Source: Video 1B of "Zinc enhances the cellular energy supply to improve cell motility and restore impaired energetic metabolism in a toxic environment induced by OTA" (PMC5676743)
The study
The authors culture human embryonic kidney HEK293 cells with or without added zinc (50 µM ZnSO4) and with or without the toxin ochratoxin A (OTA, 25 µM), for 24 h, and measure cell movement, cell shape, viability and energy metabolism.

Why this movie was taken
It is one of four (1A to 1D) recording live, unfixed, unlabelled cells with a HoloMonitor M3 digital holographic microscope (20x lens, 633 nm laser). The imaging groups are control, zinc, OTA, and OTA plus zinc. The caption does not name the condition; from the order, 1B is probably zinc alone, but this is unsure. Single panel: a tilted 3D surface view. There is no fluorescent marker; colour follows the printed bar, presumably cell height or thickness, from blue (0 µm) through grey and yellow to red (14.90 µm). The top scale runs to 130.8 µm. There are 25 frames; the interval is not stated and no clock is printed.

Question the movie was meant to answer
How do the cells move and change shape over time in this condition, for comparison with the other three?

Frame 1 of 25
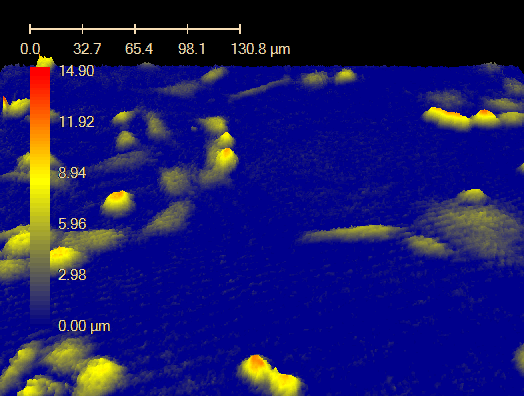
These are HEK293 cells, an adherent human embryonic kidney line, living on a flat surface. Each cell's height reflects a balance: integrin adhesions and actin-driven protrusion spread it thin, while actomyosin tension in the cortex pulls it round. Crawling needs protrusion, new adhesion and rear retraction in turn, and the actin turnover and myosin activity behind these steps consume ATP. That links movement to the energy metabolism the study measures. Zinc enters through membrane transporters and is largely buffered by proteins such as metallothioneins; if this is the zinc-alone group, the movie tests whether extra zinc changes motility and shape without the toxin. Height here comes from the light's phase delay, so a denser cell can also read as taller.

The culture is sparse, with loose clusters separated by open substrate the cells could move into. Its cells are in mixed adhesion states: many are well spread at roughly 3–6 µm, some are stretched into spindles that suggest polarity, and others are compact domes reaching about 10–12 µm. The isolated dome in the left-hand group could be preparing to divide, weakly attached or dying. The touching tall pair in the foreground may be recent daughters or simply neighbours. One frame cannot separate these possibilities or show movement.

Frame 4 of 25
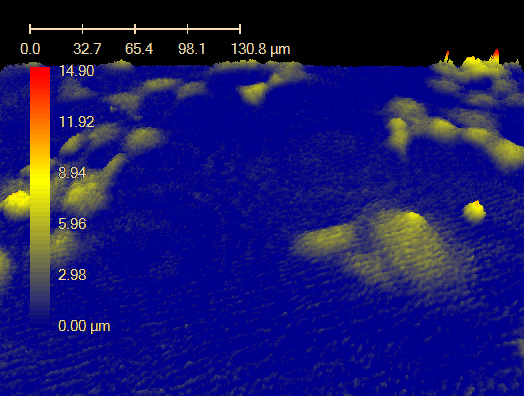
Once a shared displacement of the whole field is discounted, individual cells are still reshaping themselves while staying attached. That shift is probably stage or view movement, so the foreground pair left view and cannot be called detached. The spindle beside the large spread cell shortens into a compact body, then stretches out again by frame 4. This suggests contraction and release of adhesions at one end, followed by renewed actin-driven protrusion: a cycle of shape change more than clear directed travel.

In the far cluster, the tall chain lowers from roughly 11 to 6 µm by frame 2, probably as cells relax cortical tension and spread, though some of the drop could come from phase reconstruction. A cell at its free end reaches into open substrate as a thin process, then shortens and broadens against its neighbour, as if exploring without leaving. The small isolated dome nearby stays compact and undivided, so it seems poorly spread, but its viability is unknown.

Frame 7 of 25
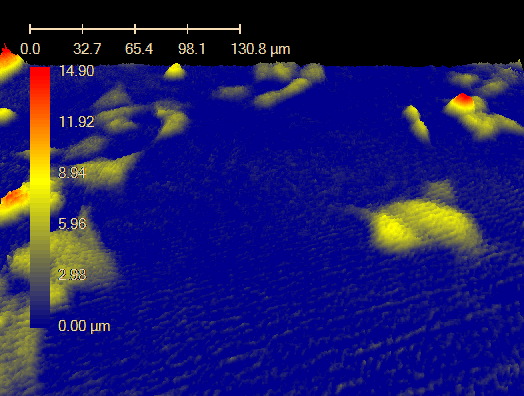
Attached cells round up, pull in and re-extend, some of them within a single step. In the left-hand group, a low cell about 5 µm high becomes a compact dome of about 12 µm in frame 5; by frame 6 one low body with a long process again fills much the same outline. Brief contraction with partial adhesion loss would do this, and surviving attachments could guide the respreading. Mitotic rounding is possible, but no daughters are seen. Another tall cell, about 12–14 µm, stays beside it at the edge of view.

The large spread cell and its neighbour draw together: by frame 7 they form one narrower mound, peaking near 7–8 µm, with a thin tail reaching into the space the neighbour occupied. Probably actomyosin contraction gathered their footprint while an old adhesion still held the tail. Nothing shows that they fused.

The small isolated dome stretches into a spindle by frame 6, so it was not permanently poorly spread; the shared shift probably carries it out of view in frame 7. In the far cluster, the end cell becomes a slender, two-lobed body that has loosened from its neighbours, and a cell at that cluster's edge rises to about 14 µm; rounding, detachment or overlap could explain this.

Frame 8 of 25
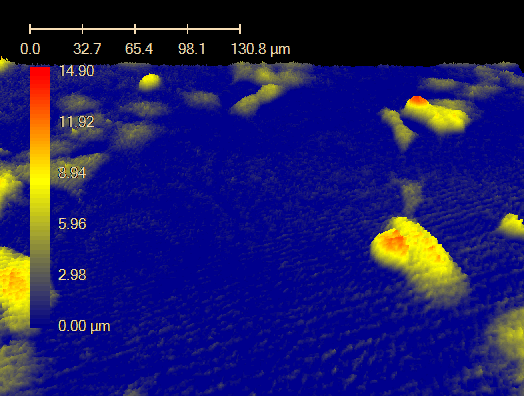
The foreground pair is contracting more strongly: its footprint narrows as its peaks rise from about 6–8 to roughly 10–11 µm, as expected if actomyosin tension gathers a fairly constant volume. The thin side tail is gone, probably because its adhesion released. A broad, low foot behind the pair now connects through a narrow neck. It could be a fresh protrusion or an anchored rear being stretched; the shared field shift hides which end moved. The two lobes look more distinct, so the cells probably remain separate rather than fused.

In the far cluster, the slender two-lobed body does the opposite, flattening to about 5 µm and broadening at one end, which suggests renewed spreading. Its neighbour there shortens its long extension and thickens, while the tall cell beside it stays near 12–13 µm without resolved division. These opposite changes argue against a uniform height-calibration shift and for each cell cycling between contraction and spreading on its own schedule.

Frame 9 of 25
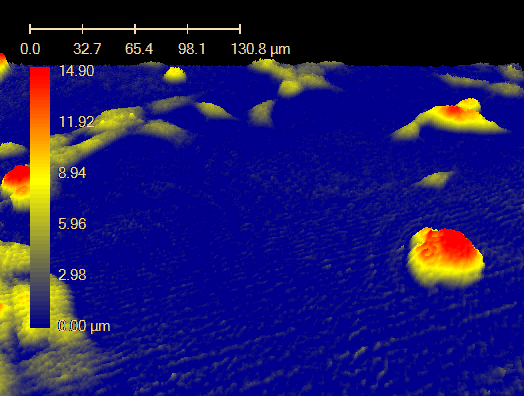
The foreground pair has drawn up into one rounded mound, its long sloping side gone as the larger lobe rises from about 9–10 µm to near the top of the scale. Adhesion release with rising cortical tension would do this; one cell rounding for mitosis is possible, but no division is resolved. A surface crease suggests that the cells remain distinct.

The low foot behind them is now a separate, thin body with tapered ends and bare substrate between it and the pair. My earlier reading as a protrusion or anchored rear now looks less likely: it was probably a small neighbouring cell whose contact broke, although a torn-off fragment remains possible.

In the far cluster, the slender body appears to rejoin the tall cell through a sloping bridge, suggesting renewed contact. The left-hand group forms longer, connected spindles. Several low cells also read slightly taller, so some height gain may be reconstruction, but the pair's changed outline supports real contraction.

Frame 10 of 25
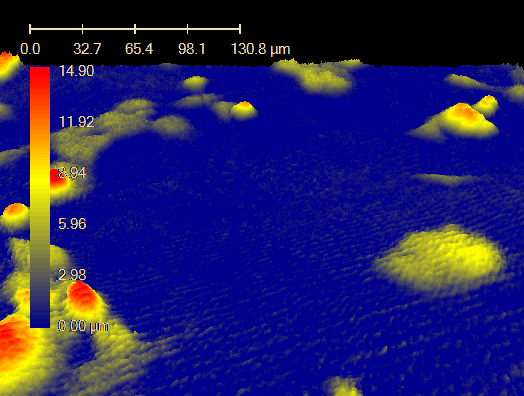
The foreground pair reverses its contraction: the mound spreads to about 1.7 times its former width as its peak falls from near the top of the scale to about 8 µm, while its summed height changes by only about a tenth. Relaxed cortical tension, renewed adhesion and actin-driven protrusion would redistribute a roughly constant volume in this way. Rapid recovery makes terminal rounding unlikely; respreading after an unseen division remains possible, but no cleavage is resolved. The crease has faded, so the cells' boundary can no longer be followed. The small separated body behind them thins into a long spindle, favouring a living cell over a torn-off fragment.

Elsewhere, cells round up. At the edge of the near left cluster, one rises to roughly 13–14 µm beside a low extension onto open substrate, suggesting contraction by one cell while it or a neighbour stays spread. A second, larger body stands about as tall at the border of view. In the left-hand group, the spindles broaden and flatten, while a compact dome about 10–11 µm high appears at the free end. These opposite changes support local cycles of tension and adhesion, although cell identities are uncertain across this large step.

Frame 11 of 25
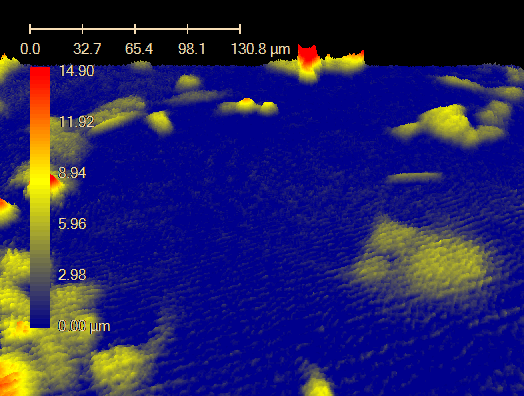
The near left cluster spreads again: its edge cell, 13–14 µm tall a frame ago, has no tall counterpart now. A broad sheet about 5–6 µm high lies there, beside a low cell sending a thin process onto open substrate. The rounding was probably brief, reversed as cortical tension fell and actin pushed the margin out. Respreading after an unseen division is also possible.

The foreground pair keeps flattening, from about 8 to 5–6 µm, and a notch opens between its main body and two side lobes. This supports persistent cell boundaries rather than fusion, though lobes of a single cell would look similar.

In the left-hand group, two smaller domes sit side by side where the compact dome was. This is the best candidate yet for division, although a neighbour drawing up beside it could look the same. Nearby, a low cell becomes compact and taller while the far cluster's tall cell lowers to about 8 µm, so cells remain out of step.

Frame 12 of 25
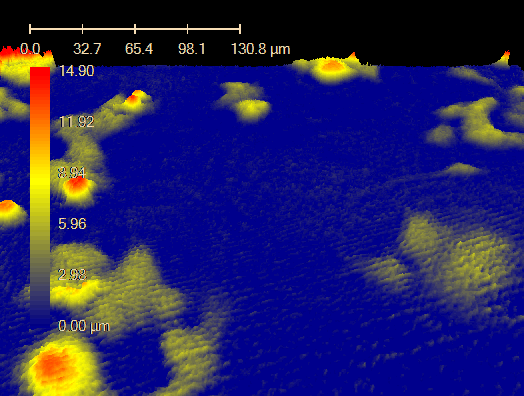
The near left cluster loosens at its edge. A domed cell about 12 µm high now stands apart, with bare substrate between it and the process-bearing cell, probably because cortical tension and adhesion turnover outpaced cell–cell attachment. It matches the tall flank seen at the border of view in the two previous frames, not the edge cell that was tall at frame 10, so that cell's respreading still stands. Beside it, the sheet sends a broad, low, pointed lobe onto open substrate, as expected from actin-driven spreading.

The foreground group thins to about 4–5 µm, with low gaps now dividing two small lobes from the main body. This favours several cells separating over lobes of one cell. The spindle behind them draws into a small mound with a faint trailing tail, suggesting polarised retraction.

The far cluster's tall cell lowers again into a branched form. The two matching domes are no longer recognisable, so division remains unconfirmed.

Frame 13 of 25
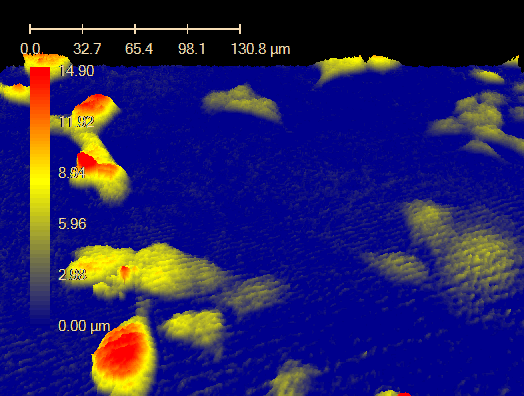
The domed cell at the near left crosses most of the bare gap toward the process-bearing cell while rising from about 12 µm to the top of the scale. The neighbouring cells shift less, so true migration is likely if this is the same cell. Its narrower, teardrop outline, with a thin process pointing toward the sheet, suggests that myosin contraction has gathered the body while a residual adhesion holds one end. A preserved tip argues against complete mitotic rounding.

The process-bearing cell also draws in, thickening to about 6–7 µm. The sheet's pointed lobe merges into a thicker mound, reversing its advance; a low cell now lies beyond it. In the left-hand group, two tall bodies remain tethered by a narrow bridge, probably through persistent cell–cell contact; a cytokinetic bridge is not established.

The foreground group on the other side stays near 4–5 µm, its gaps clearer, supporting separate cells. The thickening is therefore regional: local contraction probably contributes, though an uneven phase baseline could exaggerate it.

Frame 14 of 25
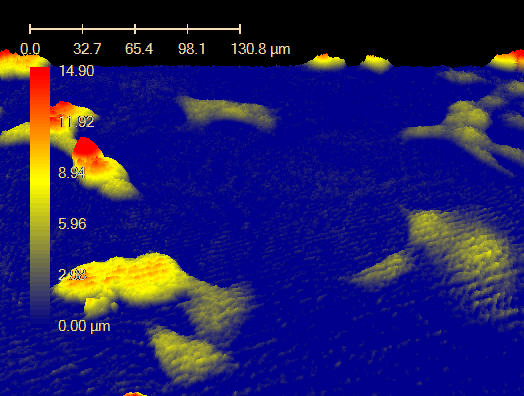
The near left mound contracts further: its sloping outer end draws in and its surface rises from roughly 6–8 to 8–9 µm, as expected if actomyosin gathers the cells' volume. The low cell beyond it now lies against this steeper edge as a thin sheet, probably having spread to make contact, although part of it could be the mound's own protrusion.

The teardrop cell has lost its thin process toward the mound, and only a tall cap, possibly the same cell, remains in view. Its last adhesion probably released, so frame 13's approach to the process-bearing cell was brief. That cell spreads again into a low wedge.

In the left-hand group, the two tall bodies stay in contact while one sends a tapered end onto open substrate. The foreground group's upper lobe rejoins its main body, weakening my separate-cell reading there, while the other side lobe lengthens into a spindle. Low, spread cells beside taller ones again argue for local rather than culture-wide control.

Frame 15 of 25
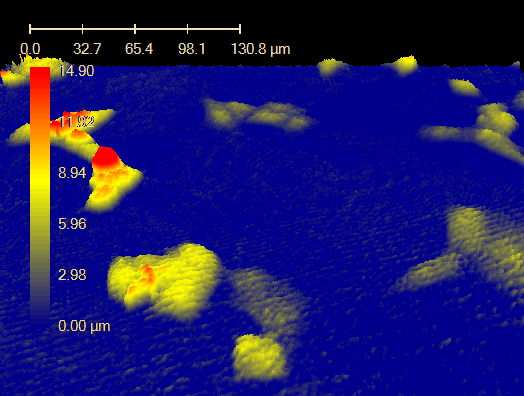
The near left mound and the thin sheet part again. Substrate opens between them, and the sheet, only about 3–4 µm high, stays behind as its own body and now reaches the process-bearing cell. This favours a separate cell over the mound's protrusion, and suggests a weak, exchangeable contact. The process-bearing cell reverses its spreading, gathering its wedge into a compact block about 6–7 µm high, probably by contraction.

The mound shortens along its length but broadens the other way and lowers slightly, so its cells are rearranging more than simply contracting. The small body at its flank is now probably a 10–11 µm ridge on it, as if one cell has pressed against or over another.

In the left-hand group, the tall body's single tapered end becomes two corners while its peak stays near the top of the scale, suggesting that protrusion is changing direction. A flat spindle farther off develops a waist; without observed rounding, two neighbours or one constricted cell seem likelier than division.

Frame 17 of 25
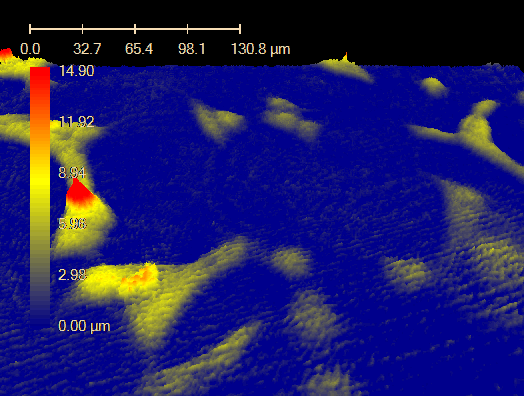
The near left mound reverses its compaction: its cells first spread into a low, concave-edged body about 6–7 µm high, then extend one long arm onto open substrate and another toward the foreground. The opposite end stays thicker, with the 10–11 µm ridge still on it. Actin protrusion probably pulls out the corners while actomyosin tension along the edge between adhesions bows it inward; different cells may form the arms. The process-bearing cell respreads too: its compact block, about 7 µm high, flattens below 5 µm and draws out into a long foreground spindle, opposite to its last contraction.

Contacts also loosen. The far spindle's waist thins and then opens, leaving two well-spread bodies. This favours neighbours parting, though late separation of daughters from an unseen division is possible. The thin sheet now appears as two small bodies, so it was probably more than one cell. The foreground group's side spindle shortens into an isolated, low patch.

In the left-hand group, the body behind the tall peak falls from above 12 to about 6 µm and spreads, yet stays bridged to it. The peak persists, so spreading remains uneven.

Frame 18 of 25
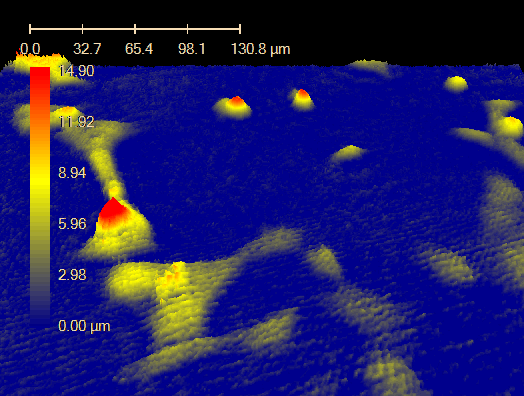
Several cells on the far side round up while those nearer the foreground stay spread. Where the two separated, well-spread bodies lay, two compact domes now peak near 12–14 µm with a low third body apart from them, so one body was probably two cells. Adhesion release with rising cortical tension would do this; mitotic rounding or early detachment remain possible. Rounding so soon after parting makes newly separated daughters less likely. A cell in the far cluster also balls up to about 8–9 µm between thin, still-spread arms, so the change is regional.

In the left-hand group, the bridge to the tall cell narrows into a slender neck while its other end stays fanned out on the substrate. The contact holds, probably under tension, and the tall peak persists. The near left mound's foreground arm broadens until it meets the foreground spindle, while its long arm thins to roughly 4 µm: probably spreading that ends in new contact, though overlap in this tilted view could mimic touching.

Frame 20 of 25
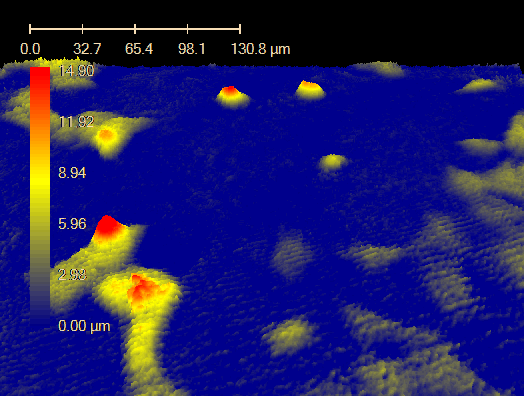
Two stretched connections give way, and the cells behind them recoil. The left-hand group's neck first tapers to a barely touching tip, then parts from the tall cell. The bridging cell shortens into its still-spread base, where a bulge rises to about 10–11 µm. Contact probably failed under actomyosin tension, letting the cell gather its volume. The tall peak persists while its low foot shifts toward the near left mound.

The mound's long arm pulls in more abruptly, leaving a patch about 4 µm high on the substrate. The arm's end was therefore probably a separate low cell, although a torn-off remnant is possible. The retracted head thickens to about 12–13 µm while the other arm stays extended, as expected if its adhesions still hold. The foreground spindle gathers into a short, isolated body, so frame 18's contact was brief or only overlap.

The two far domes remain tall. In frame 19 both elongate, and one shows two peaks of about 13 µm, one behind the other; by frame 20 each is a single mound again. A passing bulge, two overlapping cells or an unfinished cleavage could do this, so division stays unresolved. The third body rounds slightly, while a dome farther along flattens into a spindle, so cells still differ in timing.

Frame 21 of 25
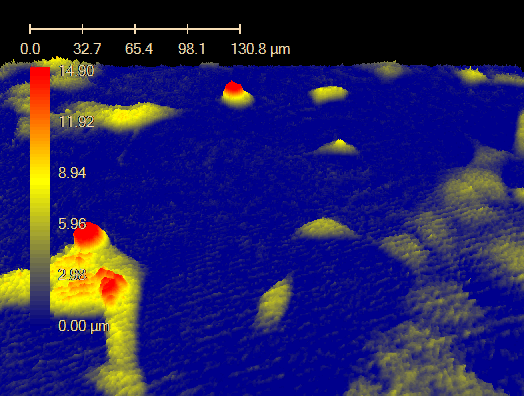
The tall left-hand cell and the near left mound come into broad contact. The gap between the tall cell's foot and the mound closes into one continuous surface, thickening there to about 8–11 µm. The two peaks stay distinct, so the cells have probably pressed together, perhaps partly overlapping, rather than fused. The foreground arm remains extended, presumably still held by its adhesions.

The bridging cell that recoiled last frame now respreads. Its bulge drops from about 10–11 to 8–9 µm as it stretches a tapered tip onto open substrate, consistent with tension release followed by renewed actin protrusion.

One far dome flattens to about 7–8 µm without visible cleavage while its partner stays near the top of the scale, so at least one rounding was reversible. The third body grows thin skirts around a central peak. The low patch left by the mound's arm, if correctly followed, thickens, tapers and shifts away, favouring a living cell over a torn-off remnant.

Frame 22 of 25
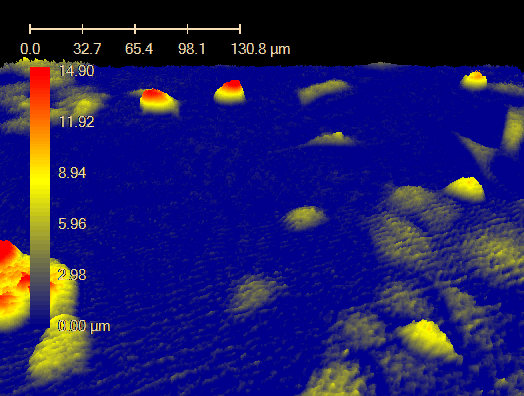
The bridging cell of the left-hand group reverses its respreading. If correctly followed, it draws in its tapered tip, rises from about 8–9 to about 14 µm and now stands apart from its low neighbours, a rounded dome next to the far one. Contraction and adhesion release fit this, though mitotic rounding is possible.

The near left mound and the tall cell travel together, well beyond the shared field shift, with peak and ridge still distinct. Their contact is therefore mechanical enough to move or pull them as a unit. The foreground arm shortens into a broad body about 6–7 µm high, with a crest against the mound. It was probably partly a separate cell, so my single-arm reading looks weaker.

Elsewhere, compact domes of roughly 9 µm stand among low cells in the foreground group and beyond it. The far dome that flattened last frame spreads further, to about 5 µm, while its partner stays tall, strengthening the case for reversible rounding. No division is resolved.

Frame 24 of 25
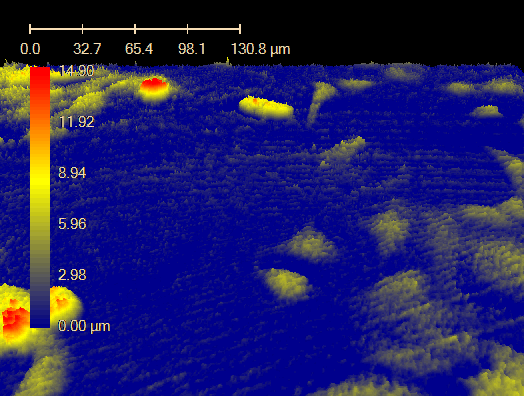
One far dome, tall since about frame 18, may now be dividing. It elongates step by step, from a round body to one with two peaks and then to a rod about 1.8 times its former length, as its top falls from the scale limit to about 9–10 µm; its summed height stays nearly constant, as expected if one cell is changing shape. Stretching while still thick, without a thin skirt, fits anaphase elongation after mitotic rounding. No furrow is resolved and the second peak is streaked, probably partly by phase error, so reversible rounding or two abutting cells remain possible. The rounded dome beside it, probably the former bridging cell, stays tall.

Other domes respread: those in and behind the foreground group flatten from about 9 to 4 µm, and the latter joins a low chain of neighbours. Two low cells on open substrate stretch into spindles, then shorten and end closer together, consistent with brief polarised extension and retraction.

The near left mound rounds at its outer shoulder, while the foreground body thins to about 3–4 µm where they meet, suggesting a weakening contact. The substrate baseline rises at far left, so apparent thickening there is unreliable.

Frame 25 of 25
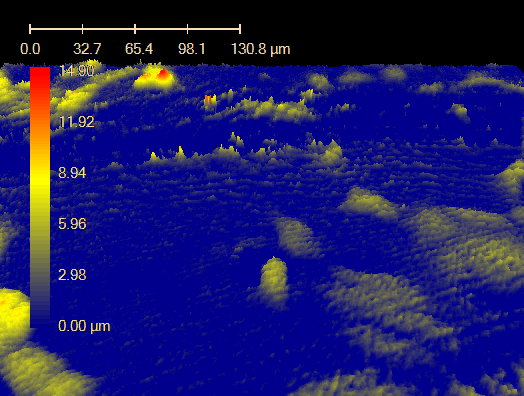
The dome that was probably the bridging cell changes shape one frame after the elongating dome beside it. Its single rounded cap gives way to a broader body with two unequal peaks, roughly 10–11 and 14 µm. Anaphase elongation or early cleavage after mitotic rounding fits, but so do uneven respreading and two abutting cells; no furrow is resolved. The rod beside it is replaced by a wider, ragged patch, mostly 3–5 µm high. Daughters respreading could do this, but phase noise now roughens the whole far area, so its division stays unconfirmed.

Nearer cells keep remodelling. One of the two low cells on open substrate gathers into a narrow upright body while its partner stays flat. The foreground body broadens against the near left mound, so their contact persists rather than failing, as I suggested last frame.

Across the movie, these cells mostly cycle locally between contraction and spreading, exchanging contacts with little sustained travel. Whether zinc alters this needs the control.

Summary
HEK293 cells hold the substrate through integrin adhesions. Actin protrusion spreads them, while actomyosin tension gathers and thickens them; both use ATP. Over 25 frames (interval unknown), cells alternated between these states on their own schedules. A left-hand cell rounded from about 5 to 12 µm at frame 5 and had respread by frame 6. The foreground pair gathered from about 6–8 µm (frame 7) to near the top of the scale (frame 9), then respread to 5–6 µm by frame 11. In the near left cluster, an edge cell tall at frame 10 was flat at frame 11; a mound compacted in frames 13–14, extended arms by frame 17 and retracted one by frame 20, though that arm may have been a separate cell. Contacts also formed and broke: a stretched neck between left-hand cells parted by frame 20, and the mound joined the tall cell at frame 21. Far domes rounded by frame 18; one flattened in frames 21–22, and another elongated in frames 23–24, with division possible but unresolved. These mechanisms are inferred from shape, since neither actin, myosin nor adhesions were labelled.

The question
The movie answers the question partly. It shows shape change clearly: cells rounded and respread (frames 4–6 and 8–11), extended and retracted processes (frames 14–20), and exchanged neighbours (frames 15–21). Movement is less certain. The best candidates for true displacement are the teardrop cell crossing a gap (frames 12–13) and the mound and tall cell shifting together (frames 21–22), but sustained directed travel was not evident. Field shifts, cells leaving view, large steps between frames and the unknown interval prevent reliable tracks or speeds.

The cells stayed mostly spread: the median height of cell-covered area was about 3.6 µm at the start and 3.1 µm at the end. In 1A, probably the control, cells also rounded, bridged and respread, and the median changed little (4.3 to 4.7 µm). In 1C and 1D, probably the OTA groups, it rose from 3.6 µm to about 7 µm as many cells became compact domes. That separation fits lasting rounding in 1C and 1D and none here, but each movie is one tilted, shifting field and the captions do not name conditions. It shows no clear difference between 1B and 1A; a zinc effect needs matched tracking with replicates.

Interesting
1. Some cells rounded and respread without visible division (frames 4–6, 8–11 and 18–22). This could reflect pulses of cortical tension; I am fairly confident of the shape changes but not of the cause. In other cells, partial loss of adhesion triggers actomyosin-driven rounding outside mitosis (PMC10165398). Imaging myosin, adhesion and chromatin markers, with and without ROCK inhibition, would separate contraction from mitosis.

2. Cell contacts probably carry tension. The left-hand neck narrowed and broke, with the bridging cell recoiling (frames 18–20), and joined cells later shifted together (frames 21–22). My confidence is moderate because overlap and identity errors remain. Laser cutting of a bridge, with cadherin and membrane labels and traction-force microscopy, would test this.

3. A far dome stayed tall from about frame 18, then became a rod with little change in summed height (frames 22–24), as a dividing cell might. The dome that turned double-peaked beside it at frame 25 was probably the former bridging cell, so they need not be sisters. Timing matters: if the frames span the 24 h culture, each step is about 1 h, whereas mitosis averaged about 45 min across seven human and mouse lines (PMC5077699). A whole mitosis could then fit in one frame, and this long rounding would not be an ordinary one. Confidence is low: no furrow was resolved and phase noise roughened the area. H2B and membrane reporters, imaged every few minutes with lineage tracking, would settle it.

